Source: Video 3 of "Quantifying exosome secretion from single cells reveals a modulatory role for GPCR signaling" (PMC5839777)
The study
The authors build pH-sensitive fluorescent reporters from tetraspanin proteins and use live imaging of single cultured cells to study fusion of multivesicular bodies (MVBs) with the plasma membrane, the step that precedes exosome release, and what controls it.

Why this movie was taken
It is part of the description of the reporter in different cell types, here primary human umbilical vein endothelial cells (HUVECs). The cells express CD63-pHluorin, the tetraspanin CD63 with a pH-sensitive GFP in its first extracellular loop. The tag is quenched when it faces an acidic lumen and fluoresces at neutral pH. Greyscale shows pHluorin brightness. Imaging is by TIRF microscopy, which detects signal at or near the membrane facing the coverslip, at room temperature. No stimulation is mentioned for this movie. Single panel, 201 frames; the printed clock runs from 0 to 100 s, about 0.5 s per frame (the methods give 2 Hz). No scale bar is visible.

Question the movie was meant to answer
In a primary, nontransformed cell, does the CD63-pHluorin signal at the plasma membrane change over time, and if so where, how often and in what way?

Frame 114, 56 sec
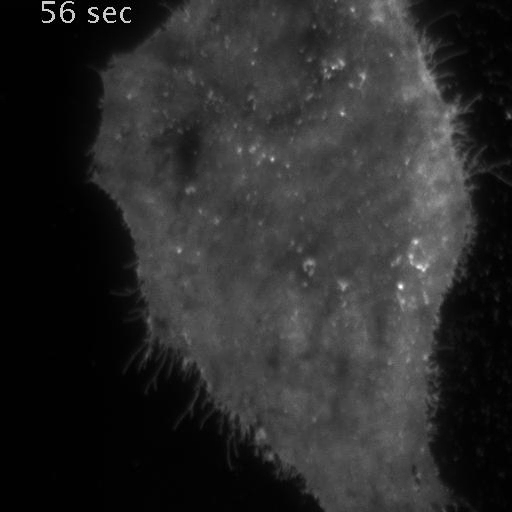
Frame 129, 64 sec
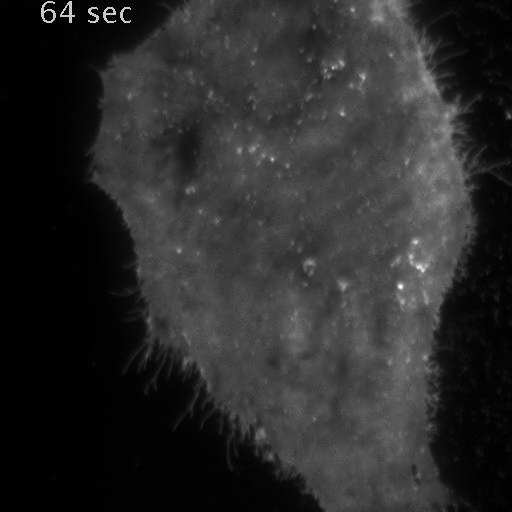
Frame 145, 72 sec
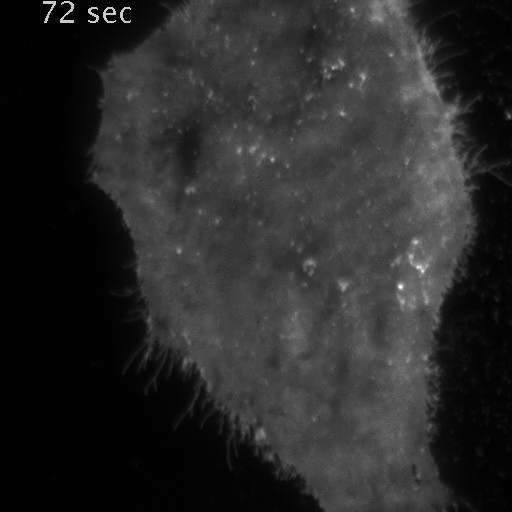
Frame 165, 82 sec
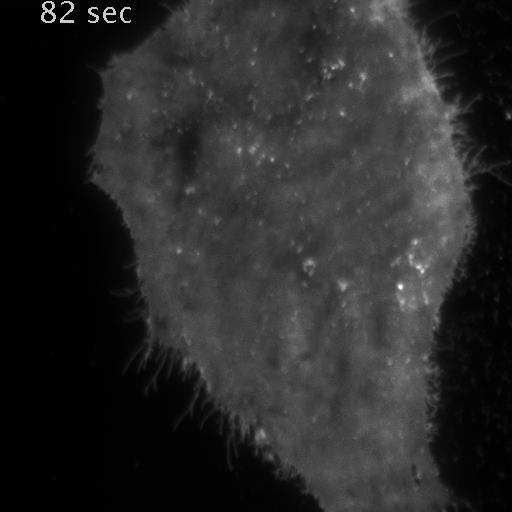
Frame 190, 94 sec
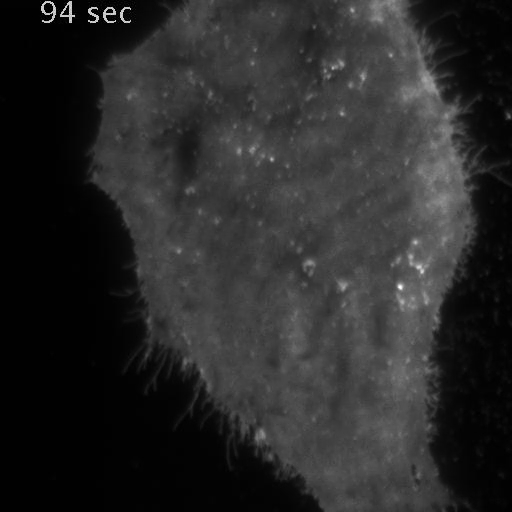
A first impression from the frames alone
Abrupt CD63-pHluorin spot at 48 s that loses about a quarter of its gain and then stays lit to the end. Seen: where there was only faint signal at 46 s, a compact fixed spot is at full brightness by 48 s and is still there at 100 s. The earlier frame-by-frame notes record onset within one half-second frame, loss of about a quarter of the added signal in about 5 s, then a plateau. Known: opening an acidic lumen unquenches pHluorin, and CD63 sits both in limiting membrane and on intraluminal vesicles. Inference: a fusion whose mobile membrane fraction leaves quickly while the rest stays on tethered exosomes, in membrane that has not flattened, or behind a narrow pore. The long plateau is the unexplained part, because full collapse should disperse most of the signal. A Weibel-Palade body could look the same in this cell type.

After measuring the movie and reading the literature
Fusion spot stays lit, as already reported
In one blood-vessel cell, a spot of exosome-marker light switches on within half a second, loses about a quarter of its light in 5-10 seconds and then stays lit for the rest of the movie, a long-lasting signal the source paper already reports, though what holds the light in place was not tested in this cell.

First, what could not be tested: no pH pulse, lumen marker, VWF marker or FRAP exists for this cell, so what holds the light in place is inference. A check of whether the lost light spreads into the surrounding membrane came out weak.

Seen: at frame 97 (about 48 s) a spot goes from background to full brightness in one half-second frame, about 30 times the earlier noise. It appears in place, loses about 23% in 5 s and 27% in 10 s, then stays at 0.72-0.85 of peak to the end. A second event at frame 90 in the adjoining cluster also persists, though it declines slowly. So 2 of 2 sustained events in one cell persist, and 1 of 2 is flat. Some pixels saturate and the illumination drifts, so the exact percentages are soft.

The same detector on other movies, corrected for brightness, finds at least 60% left at 20 s in 3 of 11 HeLa and 0 of 62 SiHa CD63 events, 0 of 19 CD9 and 0 of 9 VAMP2 events. At 40 s it is 1 of 11 HeLa (a spot that brightens) and 0 of 58 SiHa. This HUVEC therefore holds its signal better than the HeLa and SiHa cells filmed, but those had different light doses and each movie shows one or two cells, so no cell-type claim follows.

Best reading (about 85%, inferred): fusion of an acidic CD63 endosome. For the plateau, exosomes kept at the site are about even (50%). The paper recovers EVs from the cell surface and shows an open cup with vesicles by EM in HeLa. Against this, its Fig S2b shows the probe inside the vesicles losing most of its gain within about 5-10 s while the outer CD63 signal stays high. That favours CD63 held in an unflattened compartment (35%) more than I first allowed. A Weibel-Palade body is about 8%: CD63 is said to leave those sites rapidly, but fused bodies do persist.

The paper already reports the long signal (mean 106.55 s), proposes trapping or sticking, plots a mean trace with a long tail, and finds no effect of tetherin knockout. Persistent CD63 after fusion is also reported elsewhere, nearest in drug-treated HeLa and stimulated breast cancer cells. The first reader was right about the pixels and fair about the mechanism being open, but the plateau itself is neither new nor unaddressed. What remains is the decay shape in HUVEC, on two events.

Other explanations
(1) Unflattened cup or narrow-pore/resealed compartment keeping limiting-membrane CD63: about 35%, raised from 12% by Fig S2b. Against: CD63 is mobile in fused endothelial granules, so a wide open neck should drain it. (2) Weibel-Palade body: about 8%. CD63 is stated to leave WPB fusion sites rapidly; but fused WPBs round up and persist, so the round shape is no argument against; no VWF marker, not excluded. (3) Already bright vesicle entering the TIRF field: about 4%; one-frame full onset, no approach. (4) Display, splice or focus artefact: under 1%. Rest: other or mixed.

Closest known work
Nearest: PMC5839777 (source, opened): same reporter, HUVEC movie, long signal and mean trace (HeLa). Left as new: only the HUVEC decay shape, n=2. PMC5033606 (opened, passages): CD63-GFP persists after fusion in bafilomycin-treated HeLa, attributed to tethered exosomes; drug-treated. PMC6080937 (opened, passages): CD63-pHluorin MVBs stay fused over 10 min in ionomycin-stimulated MDA-MB-231. PMC4169479 (opened, passages): CD63 mobile in fused HUVEC WPBs. PMC5558267 (opened, passages): most fused WPBs persist as structures, CD63 diffuses away. PMC7190671 (opened, passages): nothing on event duration found.

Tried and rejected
My earlier statement that HUVEC sits within the HeLa range is withdrawn: after correction only 1 of 11 HeLa events keeps 60% at 40 s and it is brightening. Correction by whole-frame brightness cannot undo faster bleaching of an immobile spot, so a cell-type difference is not claimed either. Refilling after 10 s: rejected, background drifts. Full mass balance of lost light into the ring: came out against. Counter-cases to 'CD9 and VAMP2 are brief': 2 of 21 CD9 events and 2 of 16 VAMP2 events keep 60% at 5 s; 2 of 21 CD9 at 10 s. Only the 12 brightest SiHa and all HeLa detections were checked by eye; two of the faint HeLa ones sit beside a bright spot. Tetherin as tether: no effect in HeLa, untested in HUVEC.

